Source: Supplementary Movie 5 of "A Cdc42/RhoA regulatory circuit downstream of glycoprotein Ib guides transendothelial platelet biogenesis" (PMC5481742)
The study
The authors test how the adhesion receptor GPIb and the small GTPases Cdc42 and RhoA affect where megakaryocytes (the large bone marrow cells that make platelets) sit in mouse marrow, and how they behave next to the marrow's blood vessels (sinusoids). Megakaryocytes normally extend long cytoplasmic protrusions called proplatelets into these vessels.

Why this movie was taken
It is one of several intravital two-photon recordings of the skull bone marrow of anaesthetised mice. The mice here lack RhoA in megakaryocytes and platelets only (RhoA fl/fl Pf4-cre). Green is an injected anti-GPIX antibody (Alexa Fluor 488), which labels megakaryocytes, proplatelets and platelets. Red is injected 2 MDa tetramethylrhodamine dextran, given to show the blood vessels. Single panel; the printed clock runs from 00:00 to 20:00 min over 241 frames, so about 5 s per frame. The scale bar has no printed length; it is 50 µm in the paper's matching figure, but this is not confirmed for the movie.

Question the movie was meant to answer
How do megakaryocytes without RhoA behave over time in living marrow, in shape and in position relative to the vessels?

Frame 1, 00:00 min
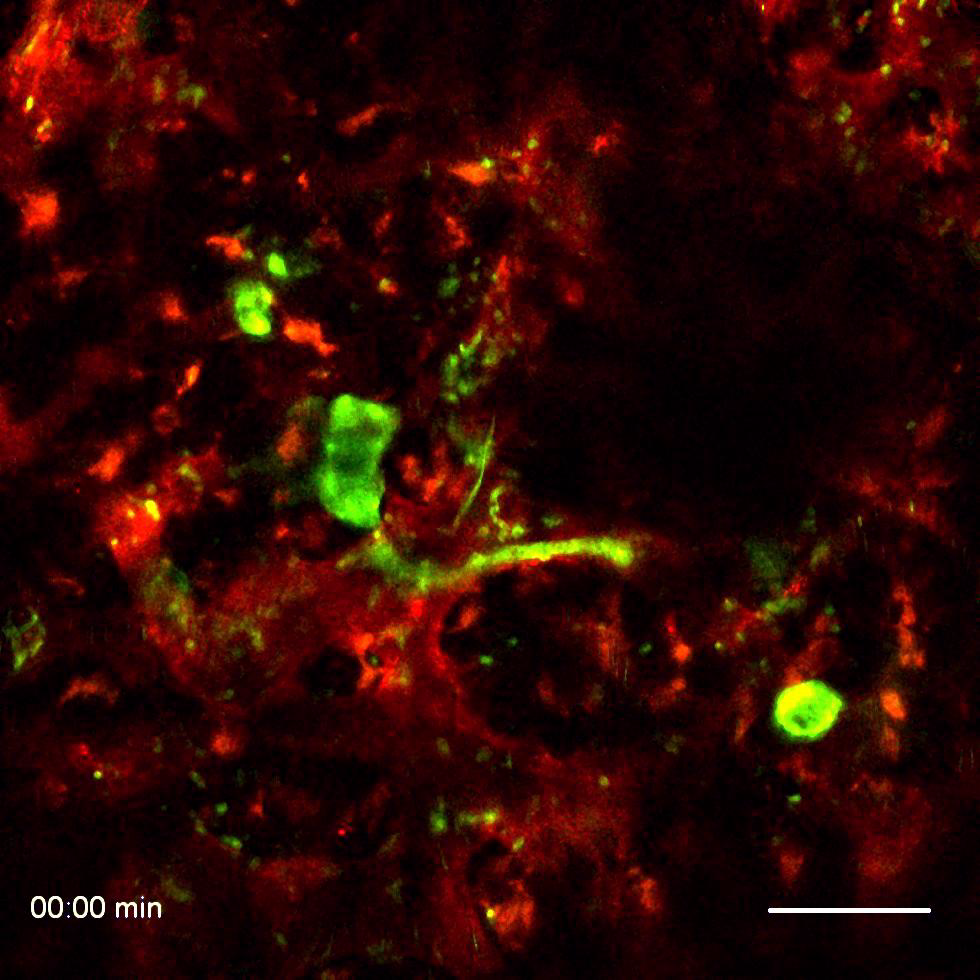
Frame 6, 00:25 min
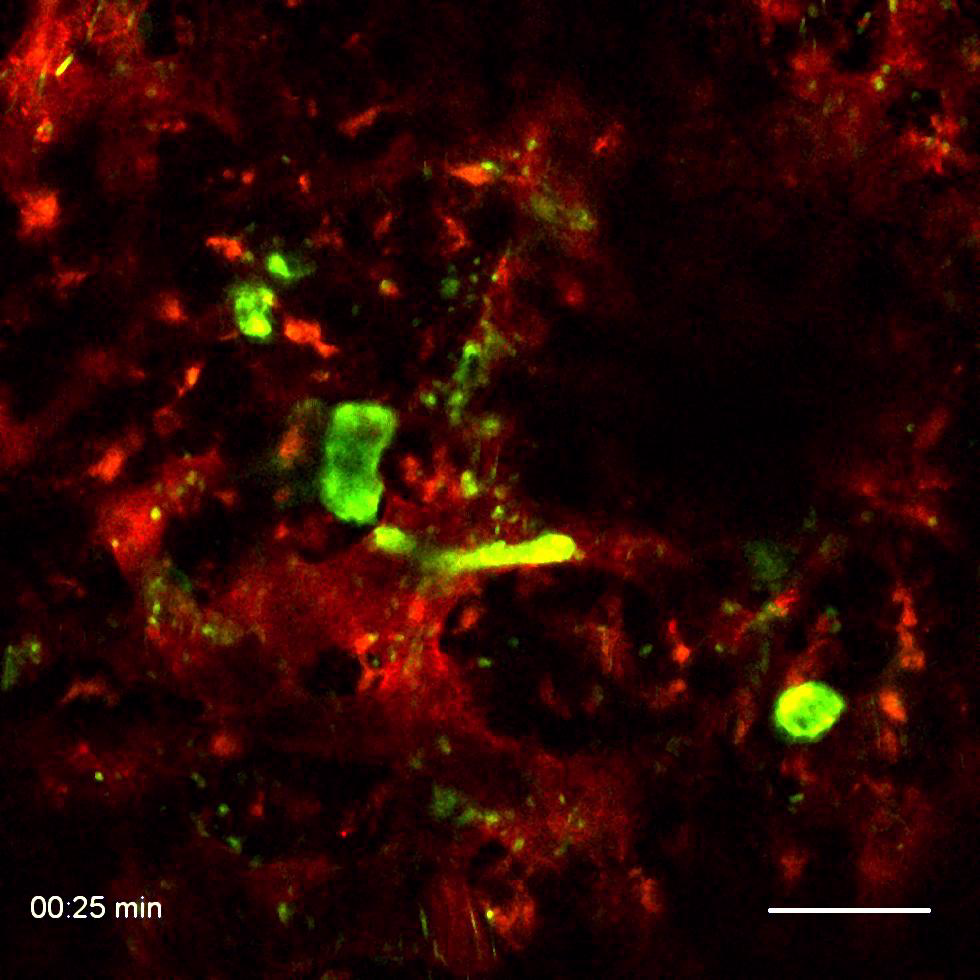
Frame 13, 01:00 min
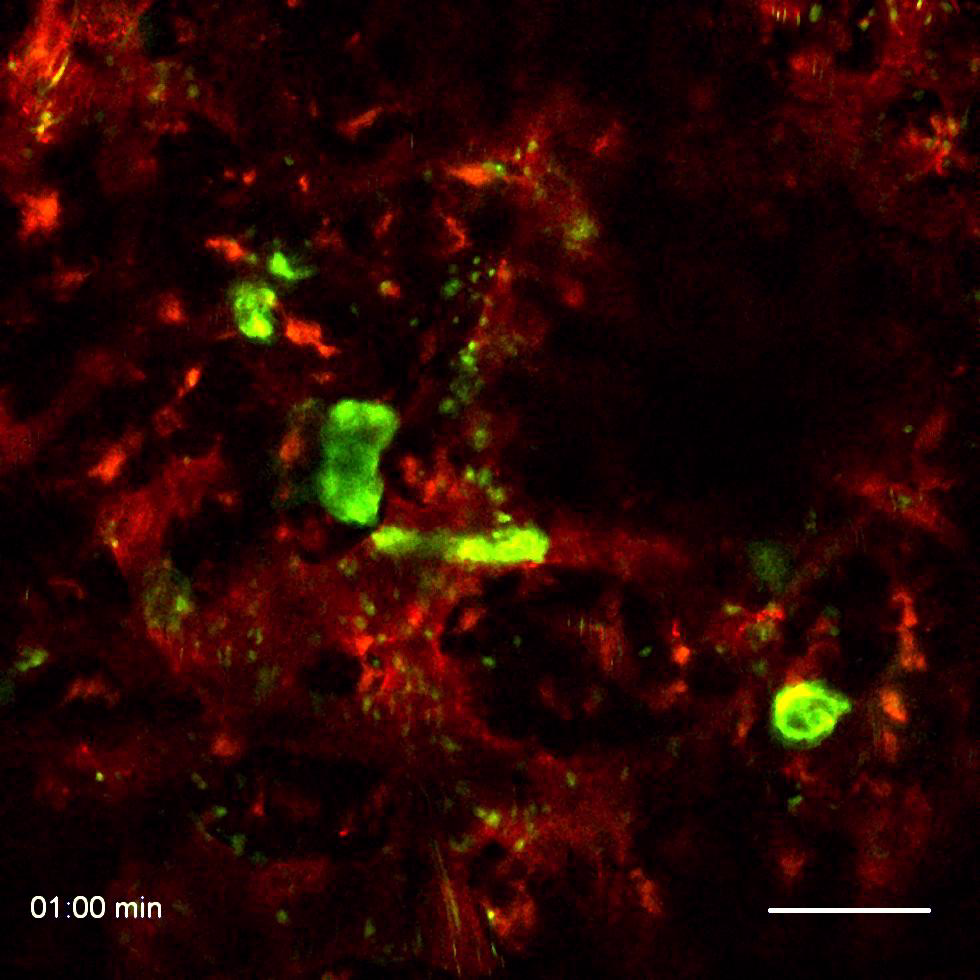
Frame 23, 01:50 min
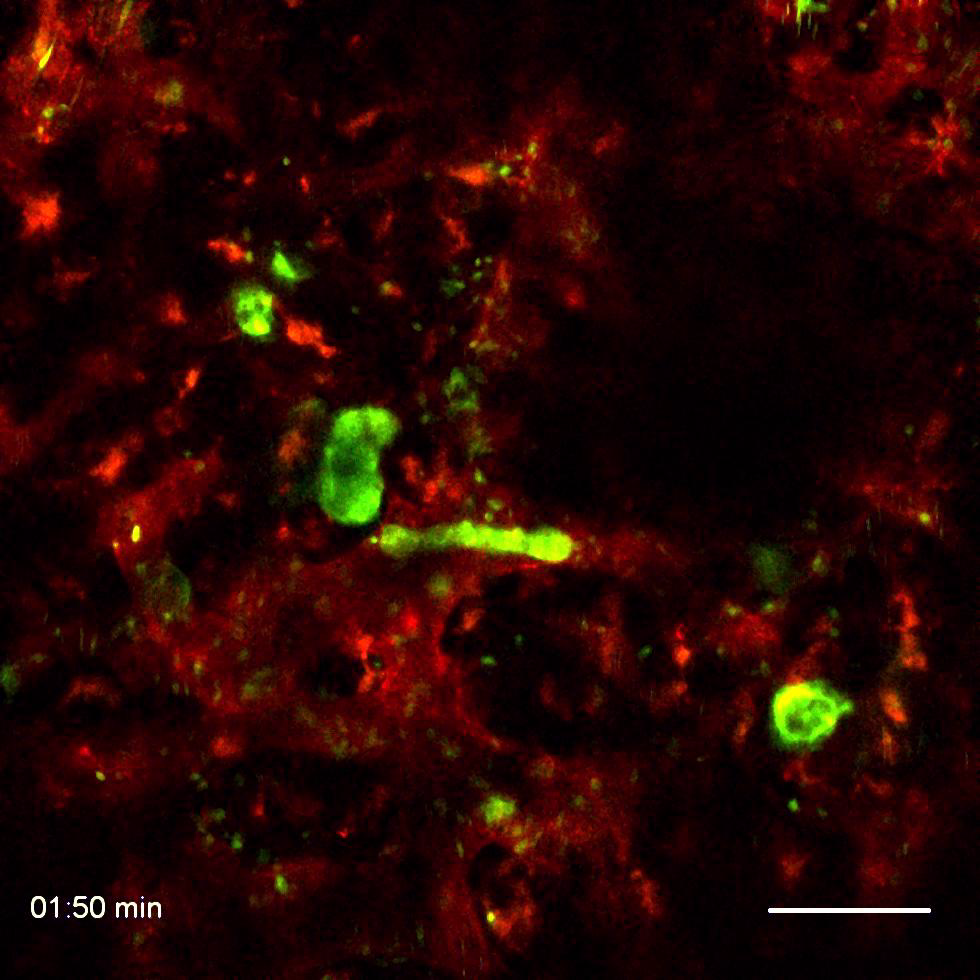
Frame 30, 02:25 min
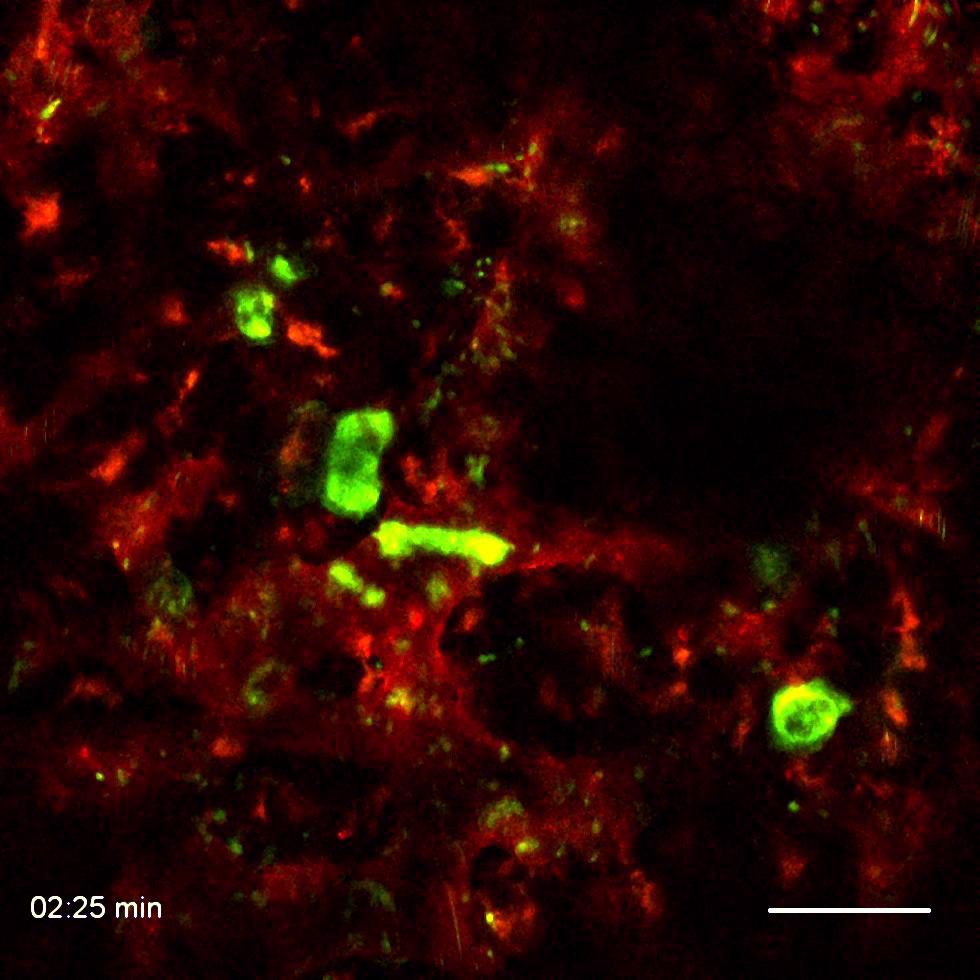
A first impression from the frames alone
Volume may be kept while much of the apparent surface vanishes. Inference from rough sizes in the notes: a cylinder 80 µm long and 6 to 7 µm thick holds about as much as a sphere of 15 to 18 µm, and this comparison does not depend on the bar length. The smooth ball would have only about half the outer surface of the shaft. No large shedding was seen. The missing membrane would have to fold, be internalised or pass to the parent. Megakaryocytes have internal demarcation membranes, so a reversible surface reservoir in the released piece is plausible. It could explain how the process stretches and recoils in seconds, and could supply membrane for later platelet formation.

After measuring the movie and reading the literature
Platelet-forming arm shortens into ball, losing outline
In one recording, a long arm of a platelet-producing cell in living mouse marrow shortens into a ball and floats away; its outline surface appears to shrink, which fits the known folded membrane store of these cells, but neither its volume nor any inward movement of membrane could be measured from a single optical slice.

The claim rests on one arm in one movie; no arm in the five other movies rounds up in the frames sampled. The decisive test, volume and surface in three dimensions, cannot be run on a single plane, and the sign of membrane moving inward was looked for and not found.

What is seen: in a mouse whose megakaryocytes lack RhoA, a green arm over 80 µm long lies in a sinusoid. Its tip draws back 27 µm in about 50 seconds, advances 12 µm, then withdraws until the arm is a ball on a thin tether. The tether is last seen near frame 131 and the ball leaves near frame 205. Drift and repeated frames do not explain it.

The first reader held that volume is kept while half the outer surface vanishes. At four brightness thresholds the ball has 0.69 to 2.4 times the arm's apparent volume, so conservation is permitted, not measured. Outline surface falls to 0.49-0.76 at three thresholds but 0.68-1.01 at the strictest. 'Half' follows mainly from geometry, since a cylinder of this shape rounded at equal volume must keep about half its side surface. Defocus, a side branch and saturation add error.

Could folded membrane take up the surplus? The arm is already filled with membrane label before it shortens: its cross-section peaks in the middle in frames 1-4, unlike modelled hollow tubes unless the section just grazes the wall. The ball is filled too. So a store of internal membrane probably travels inside the arm (inference), in keeping with electron microscopy of RhoA-deficient cells. But because both shapes are filled, the filled ball does not show that outer membrane went inside. Cause and mechanism are untested. Return through the tether remains possible: parent brightness rose, though its area did not.

The nearest work, PMC6211653, measured cell surface rising with protrusion length and showed internal membrane fusing with the outer membrane, in protrusions that also retract. What remains new is one recoil, rounding and release. The source paper reports release of large fragments and prints one still of this arm, but no recoil, rounding or surface.

Verdict: a real shape change, a plausible reservoir reading that extends known biology, and a quantitative claim beyond what one optical slice can carry. Whether losing RhoA matters cannot be told. Fast z-stacks with separate membrane and cytoplasm labels would decide.

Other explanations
1. Single-plane and threshold geometry produce the numbers; about 30 %. For: volume ratio 0.69-2.4, surface ratio 0.49-1.01; ball diameter changes about 3 µm with position; parts of the arm leave the plane. Against: length falls about four-fold, so some loss is hard to avoid unless the arm was flat or the ball is not round in depth.
2. Return of membrane or cytoplasm to the parent; about 12 %. For: a tether is visible to about frame 131, and parent mean green rises from 89 (frame 15) to 120 (frame 131). Against: parent area at threshold 60 stays 410-460 µm2 until frame 151. Not excluded.
3. Shedding; about 5 %. For: a side branch (frames 2-10) and green clumps nearby (frames 28-44). Against: they look like passing platelets or aggregates; not tracked to an origin.
4. Real swelling; about 3 %. For: ratio up to 2.4. Against: it tracks brightness and focus.

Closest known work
PMC6211653 (opened), nearest. Same: in mouse marrow, large sinusoidal protrusions extend and retract; internal membrane is continuous with plasma membrane; 3D surface rises with protrusion length (one shown, three similar). Differs: it concerns attached protrusions in platelet-depleted mice not lacking RhoA; the passages read contain no rounding to a ball and release. Left as new: the recoil-and-release case, with internal label in arm and ball; n=1.
PMC4698757 (opened): demarcation membrane as surface-connected reserve, rat megakaryocytes.
PMC7614665 (opened): released preplatelets as shafts, barbells or giant platelets; no membrane accounting.
PMC5575107, PMC3728925 (abstracts only): membrane reservoirs in other cells.
PMC5481742 (source, opened).

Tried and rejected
First segmentation included attached platelets, replaced in a check. Label budget: saturated and inconsistent. My earlier view that the arm is too thin to test rim against core was wrong; tested in a check. The neighbouring cell as rim control is weak: it has a ring with a dimmer core in frames 1-97, but at 131 and 169 its measured profile rises inward (its dark hole had dropped out of the mask), and the core may be a nucleus, so it shows resolution only. Red inside the arm as dextran in open channels: at green 120-160, red is 143-147 in the arm (frames 1, 4), 90-113 in the ball (frames 82-195) and 51-65 in the parent, but bleed-through, lumen light and depth cannot be separated. Searches found no direct print match.

